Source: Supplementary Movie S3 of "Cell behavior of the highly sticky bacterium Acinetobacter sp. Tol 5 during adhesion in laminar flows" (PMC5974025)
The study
The authors pump suspensions of Acinetobacter sp. Tol 5, a bacterium that carries the adhesive surface fiber protein AtaA, through glass flow cells at controlled shear stresses. They use resting cells in medium without carbon or nitrogen sources, and watch how cells behave at the glass surface.

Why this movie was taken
It looks at the liquid flow and the cells it carries near a cell clump already immobilized on the bottom of a square glass tube (1 mm inside). It is a single transmitted-light view with no fluorescent marker visible. The text places it at a shear stress of 7.57 mN m-2. Flow is probably left to right, as in the paper's figures, but this is not stated for the movie. The cells are probably wild type; a mixture with AtaA-lacking cells cannot be excluded. The red ellipse is a drawn overlay. No clock or scale bar is shown, and the frame interval is not given.

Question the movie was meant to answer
How do the liquid and the cells suspended in it move around an immobilized clump?

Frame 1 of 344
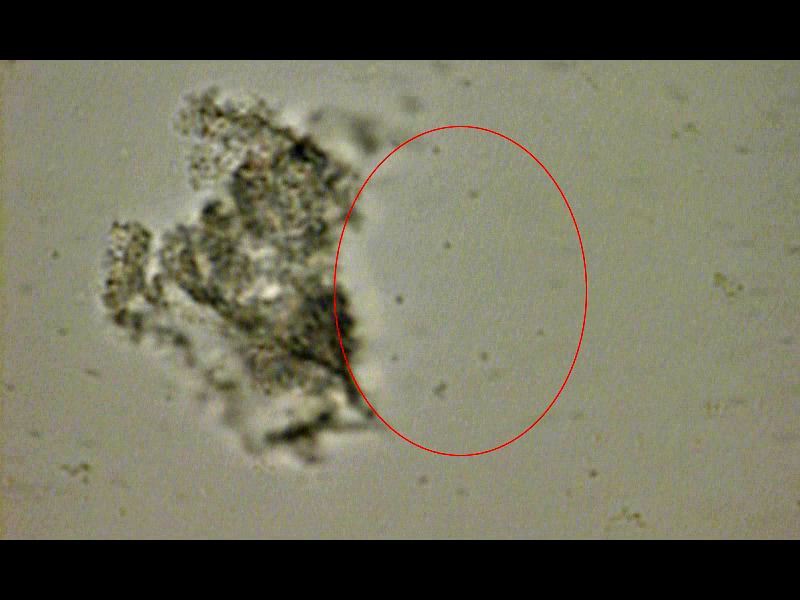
The clump is a community of Tol 5 cells held together and to the glass by AtaA, a long trimeric fiber protein on the outer membrane. Other work shows that AtaA makes cells stick both to abiotic surfaces and to each other. These resting cells lack carbon and nitrogen sources, so growth should add little, and any change in the clump should come mainly from cells arriving, leaving or being rearranged by drag. Laminar flow carries suspended cells along the floor, slowest next to the glass. The movie asks how an obstacle of stuck cells redirects that delivery, and whether cells linger in its shelter long enough for their fibers to make contact.

At this moment the clump is a lobed, porous aggregate: granular masses of packed cells are joined by narrower bridges, with open gaps between them. Its densest parts are probably several cell layers thick, and its blurred margins suggest that it rises out of the focal plane into faster liquid. Around it are scattered single cells and small groups. The marked region beside the clump, probably its downstream side, holds a few compact, separate cells, while some faint elongated smears outside it may be cells moving during the exposure. One frame cannot establish flow direction, speed or which small cells are already attached.

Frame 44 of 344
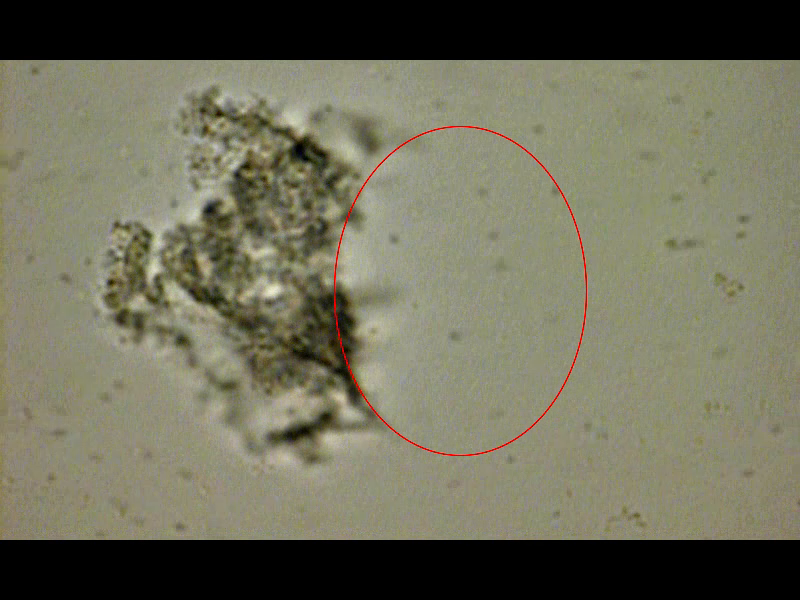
The clump keeps its architecture under drag while the flow parts around it and closes behind it. Its lobes, bridges and gaps hold their positions, so AtaA-mediated contacts, probably many per cell, are withstanding this shear. A few small groups farther from the clump also stay put and are evidently stuck to the glass. Suspended cells travel from the outlying lobe's side, pass the clump's flanks and turn inward behind it, so the marked region is its downstream shelter. A hooked group enters from the upper flank, drifts slowly toward the midline and is then swept away downstream. From the opposite flank a single cell creeps inward and edges slightly back toward the clump, a first hint of weak return flow.

One change persists: a blurred, tapering tuft appears whole on the clump's downstream edge between frames 35 and 36, first slanted, then swinging into line with the flow. It was therefore not built cell by cell. It is probably a cell group tethered at one end above the focal plane, either just caught from faster liquid or a strand flipped loose from the clump; the frames do not decide. In other bacteria, preformed flocs caught on a post are drawn into streamers in less than a second (PMC4538384).

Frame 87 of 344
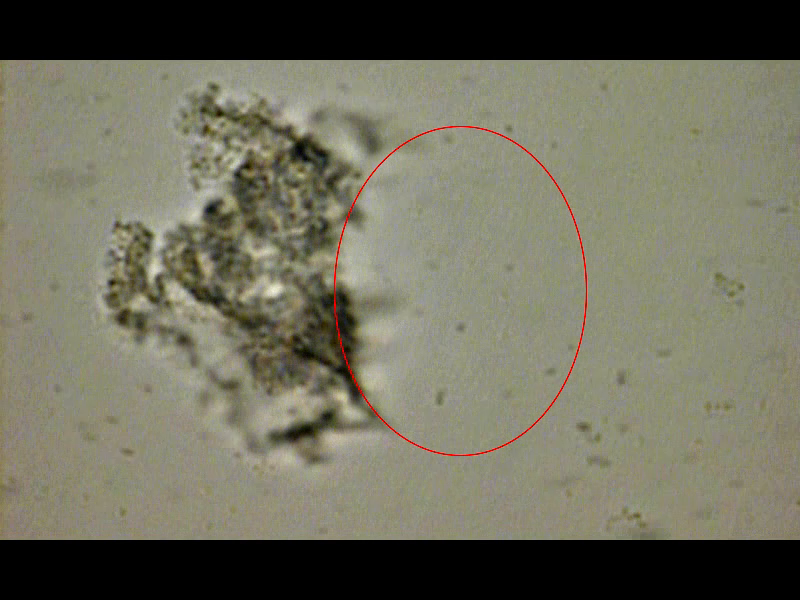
The shelter beside the clump is still exchanging cells without visibly retaining them. Each sampled view of the marked region shows a few compact cells in new positions, and none becomes a fixed resident. Weak drag alone is evidently not enough: a cell must also come within reach of a surface, and AtaA fibers are known to extend only a few hundred nanometres. Many of these cells probably pass above the glass or too far from the clump to bind.

The suspension also carries small multicellular groups. One crosses the outer margin of the shelter and is soon gone, so cells that already cohere can pass this sticky clump without joining it.

The tuft stays rooted at the clump's edge and keeps pointing away from it, its faint tip varying slightly. This supports a flexible, drag-aligned tether, but there is no clear lasting growth. The clump's main lobes and the attached groups farther away also hold, so arrival and loss leave no visible net change.

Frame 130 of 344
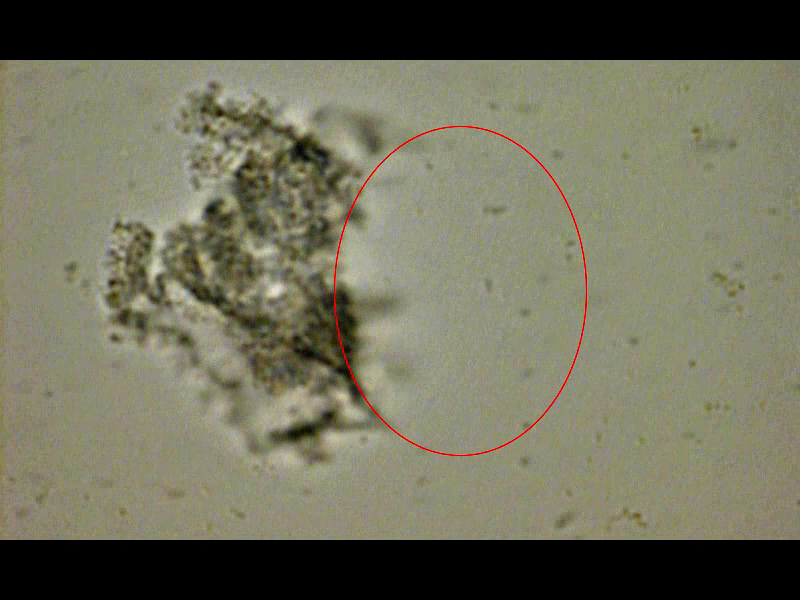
The clump still holds against drag while the cells in its shelter are replaced, and those cells move at clearly different speeds. Cells close behind the clump move at only about a quarter of the speed of those beyond the shelter, and they come in from both flanks, turn near the midline and then accelerate away downstream. Two cells from the upper flank first edge slightly back toward the clump beside the tuft, which supports a weak return flow there. A compact multicellular fragment enters from the lower flank and passes through without staying.

Well beyond the shelter, a small group of perhaps three or four cells drifts in around frames 98 to 103, docks on a single cell already stuck to the glass, then folds into a tighter cluster and stays. This is the clearest capture so far, and it happens in open flow: AtaA on the attached cell and on the newcomers probably made the bond.

Between frames 128 and 129 a blurred body appears just off the clump's lower flank and is still there now. It could be a suspended group above the focal plane or cells beginning to catch; only longer persistence would show capture. The tuft is little changed.

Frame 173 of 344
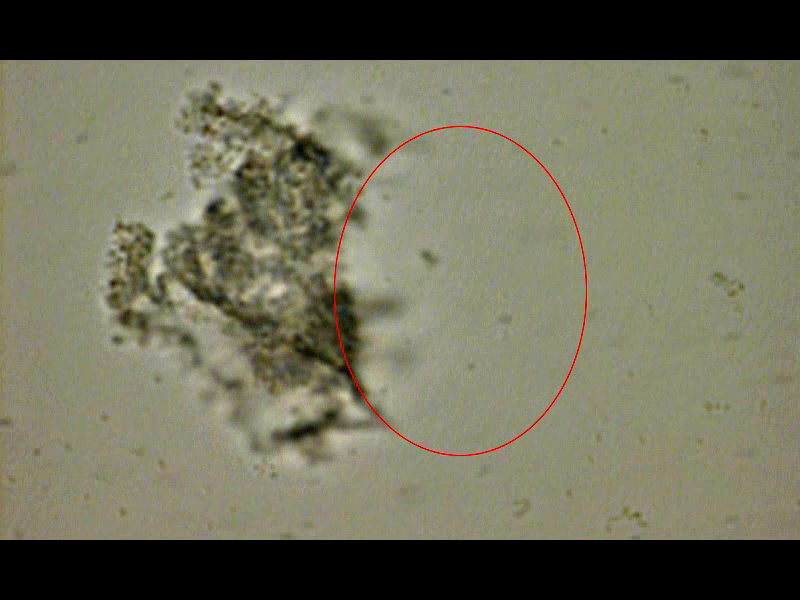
The clump now seems to hold a second appendage in its shelter. The blurred body off its lower flank, unresolved earlier, remains near the same place throughout while its outline and darkness waver. Persistence favours a small cell group tethered above the focal plane, probably through AtaA, over a passing one. Its attachment point is out of focus, so whether it was caught from the flow or loosened from the clump remains open.

Cell traffic through the shelter is uneven: the marked region is nearly empty mid-interval, then a compact multicellular group enters past the clump's upper flank at about frame 165. The same group can be followed to the present, moving slowly toward the midline while gaining almost no distance from the clump. It is thus carried nearly at right angles to the main flow, the inward leg expected where liquid closes behind an obstacle or turns into a wake vortex. Its outline changes from frame to frame as it turns over, and it stays free despite passing close to the clump.

The main lobes and the first tuft hold, so drag still causes no visible net loss.

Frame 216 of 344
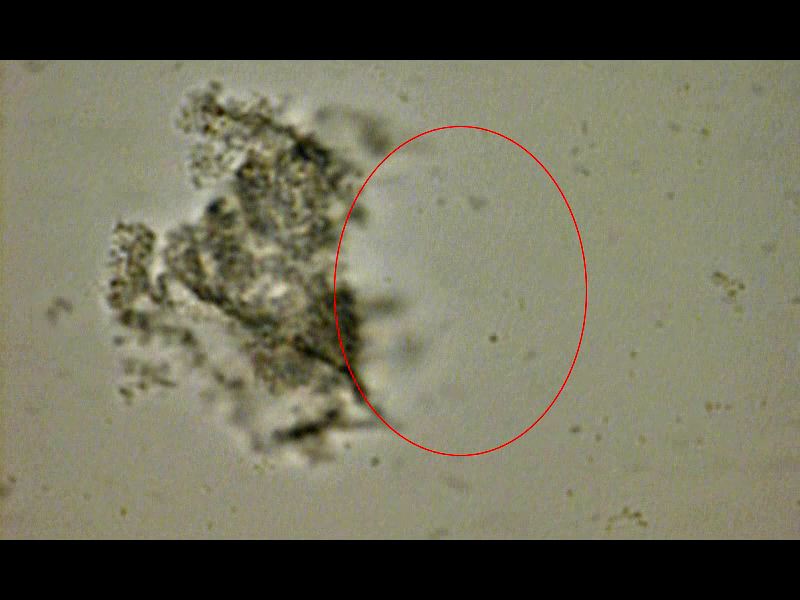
The flow has just brought a preformed cell aggregate up to the clump's upstream side and is turning it along the lower flank. A loose, branched group of perhaps a dozen or more cells entered at frame 212, tumbled toward the outlying lobe and is now drifting obliquely past the fringe below it, with little loss of speed. A smaller curved group follows farther out. The aggregate arrived already assembled, probably held together by AtaA in suspension. So far it is being deflected rather than caught: the exposed side delivers cells, but the passing liquid also pulls them along. If it binds farther on, many cells will join in one step.

In the shelter, the group last seen near the midline was carried out downstream by about frame 182, slowly at first and then faster as it left the clump behind. Other cells come and go without settling. The second blurred body darkens abruptly between frames 180 and 181 and then holds, so more cells may have caught on it or it may have swung into a denser view. The first tuft also persists.

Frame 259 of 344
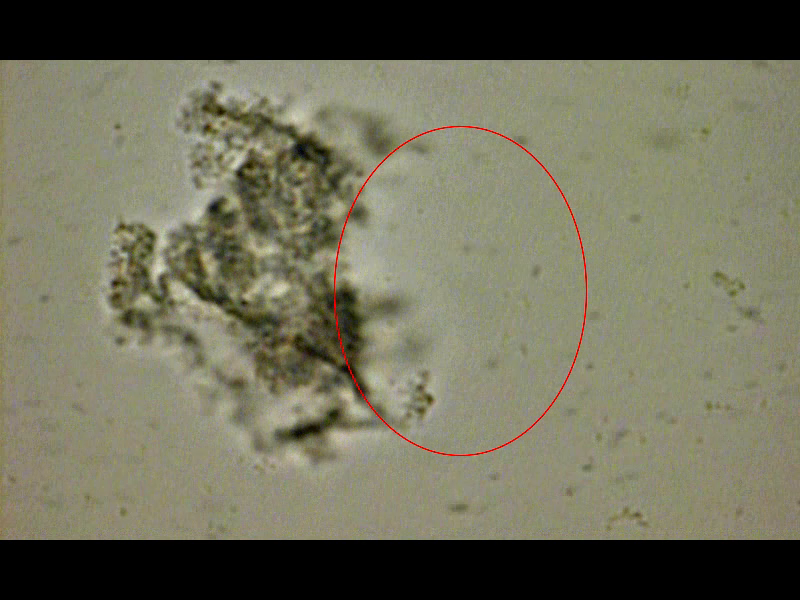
The shelter's edge has now captured a multicellular group. The loose aggregate from the upstream side can be followed without a break: it tumbled along the clump's lower flank at nearly the pace of free cells, reached the trailing strand at the downstream tip by frame 226, swung around it into the shelter, and has stayed in place since about frame 231 with only slight changes in outline. It carries perhaps a dozen or more cells to the clump in one step, far faster than single-cell arrivals.

The place of capture is telling. The exposed flank touched or nearly touched the aggregate but did not stop it; it stopped only where it turned into slower liquid. Drag probably fell there, giving AtaA fibers on several cells time to bind. Because it pivoted about the tip before stopping, a link to the clump's trailing strand is likely; its sharp focus suggests that it also lies near the glass, but anchorage there is not shown. In another movie of this study, groups likewise slide along an immobilized clump and lodge at its rear.

Single cells still pass through the shelter, and both blurred appendages persist.

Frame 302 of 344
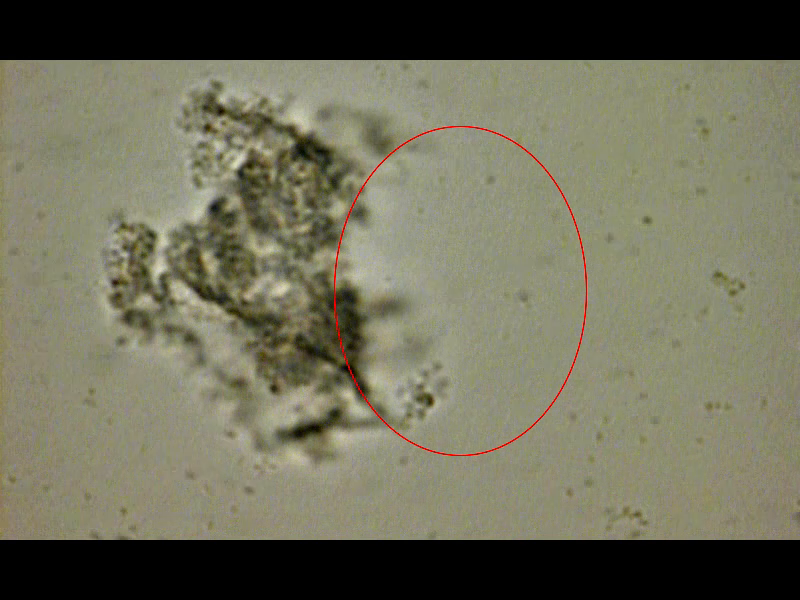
A second multicellular group has joined the one caught beside the clump's lower downstream tip. It entered from upstream at about frame 268, slid along the same lower flank, reached the tip near 278 and merged with the captured group by 280. Cells then stood out at the group's outer edge, and its visible area has since stayed roughly a tenth to a fifth larger, while the dark core kept its place. The wider, looser outline is therefore explained mainly by arrival rather than by the first group opening. The caught cells probably act as a sticky extension of the clump, with AtaA on both partners.

Other cells show why most are not kept. One from the upper flank drifts inward, edges slightly back toward the clump near the midline, rounds the tip of the tuft and leaves downstream, growing faint and blurred as if lifted from the focal plane. This is the clearest turn seen in the shelter and fits one side of a weak wake vortex. A big blurred body lies over the shelter for a single frame, so it was probably carried fast above the floor, out of reach of the glass-bound cells: the shelter is layered as well as slow. The main lobes and both blurred appendages persist.

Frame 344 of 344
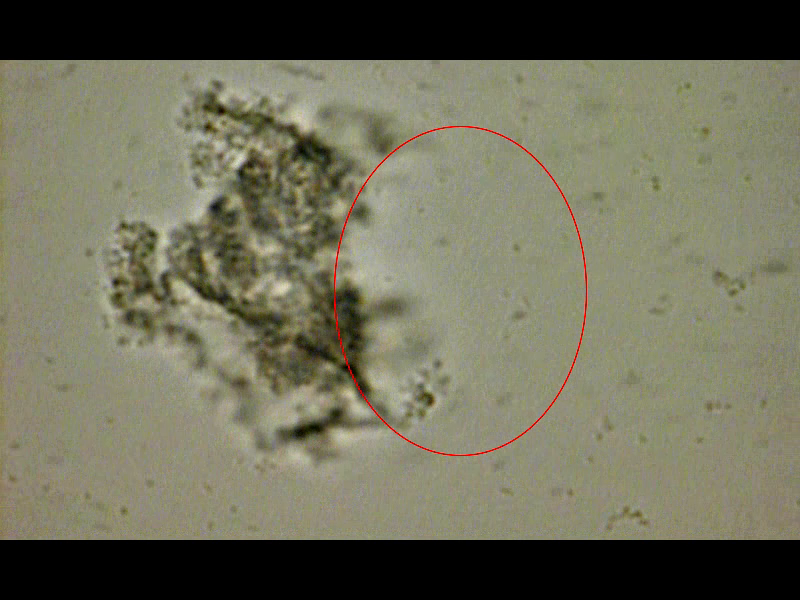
The flow keeps the same path around the clump to the end. Suspended cells part upstream, pass both flanks, converge behind and leave along the midline, about as fast beyond the shelter as earlier. The elongated, defocused groups lie along these paths and are probably carried higher above the floor.

Another aggregate meets the clump's exposed outlying lobe at frames 339 to 340. By the next frame most of it is no longer visible in front of the lobe, with only a few cells lingering nearby; it may have been carried over the lobe or partly caught on top of it, out of focus. Small cells still change places in the shelter. The captured group keeps its core and spread outline almost unchanged, so its contacts with the clump or glass hold and no further large group visibly joins it.

Both appendages persist, and the tuft reaches slightly farther downstream than when it appeared. Compared with cells fixed to the glass, the clump's upstream parts have crept downstream by about 2% of its length over the movie, so the AtaA-bound mass probably yields a little under drag, although slight focus drift may contribute. Over the movie the shelter slowed many cells but kept mainly groups, so lingering there makes capture possible, not certain.

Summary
Acinetobacter Tol 5 cells form a clump held to the glass and to each other, presumably by AtaA. The clump acts as an obstacle with a slower shelter on its downstream side. No clock is shown, so times are frame numbers. The main lobes kept their architecture from frame 1 to 344, with a creep of about 2% of the clump's length, so the adhesion withstood this drag. Cells in the shelter were repeatedly replaced, and few stayed. A blurred tuft appeared whole on the downstream edge between 35 and 36 and persisted. A second blurred body appeared between 128 and 129, darkened at 181 and persisted. Both are probably cell groups tethered above the focal plane. At 98 to 103 a small group docked on a cell already attached well beyond the shelter. A loose aggregate entered upstream at 212, tumbled along the lower flank, swung around the downstream tip and stopped by about 231. A second group entered at about 268, took the same route and merged with it by 280, so its spread outline reflects arrival. The joined group then held to 344.

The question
The movie answers it well for cells near the floor. Followed frame to frame, cells part around the clump, pass both flanks, turn inward behind it and leave along the midline. Close behind the clump they move at roughly a quarter of the speed, or less, of those beyond the shelter. A group at 165 to 173 moved almost straight across the flow toward the midline, then was swept out. Several cells, from both flanks (about 28 to 46, 111 to 126, 285 to 300), also edged slightly back toward the clump before turning; those from the upper flank could be followed out downstream. These mirrored inward turns with weak return motion fit the twin vortex named in the authors' title for this movie, but no full closed loop was traced and height was not measured. Large blurred bodies that cross in one or two frames (for example 288) suggest much faster transport higher up. Another movie of the study also shows flow curving around a clump and closing behind it.

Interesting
First, preformed groups may be the units that enlarge a colony: two aggregates were captured in succession at the downstream tip, and a smaller group docked on an attached cell. Many AtaA contacts could form together. Confidence is moderate to high for group capture and low for a general advantage. Matched suspensions of single cells and aggregates, with and without AtaA, could be compared.

Second, the clump may grow mainly at its downstream corner. Both aggregates slid along the exposed flank and stopped only where they turned into slow liquid, and another movie of the study shows the same at a clump's rear. Single cells gained little there: about one clear new attached cell in the shelter against about five sites farther downstream, too few to compare, and the floor came into sharper focus with time. Confidence is moderate. Mapping every contact and capture against local speed would test this.

Third, the tethered appendages appear within one frame, align with the flow and persist, like streamers that form in under a second from caught flocs in other bacteria (PMC4538384). They may extend the clump's reach. Confidence is moderate for tethering and low for extended reach. Fast three-dimensional imaging during flow steps or reversal, with labelled incoming cells, could show their attachment, bending and capture.

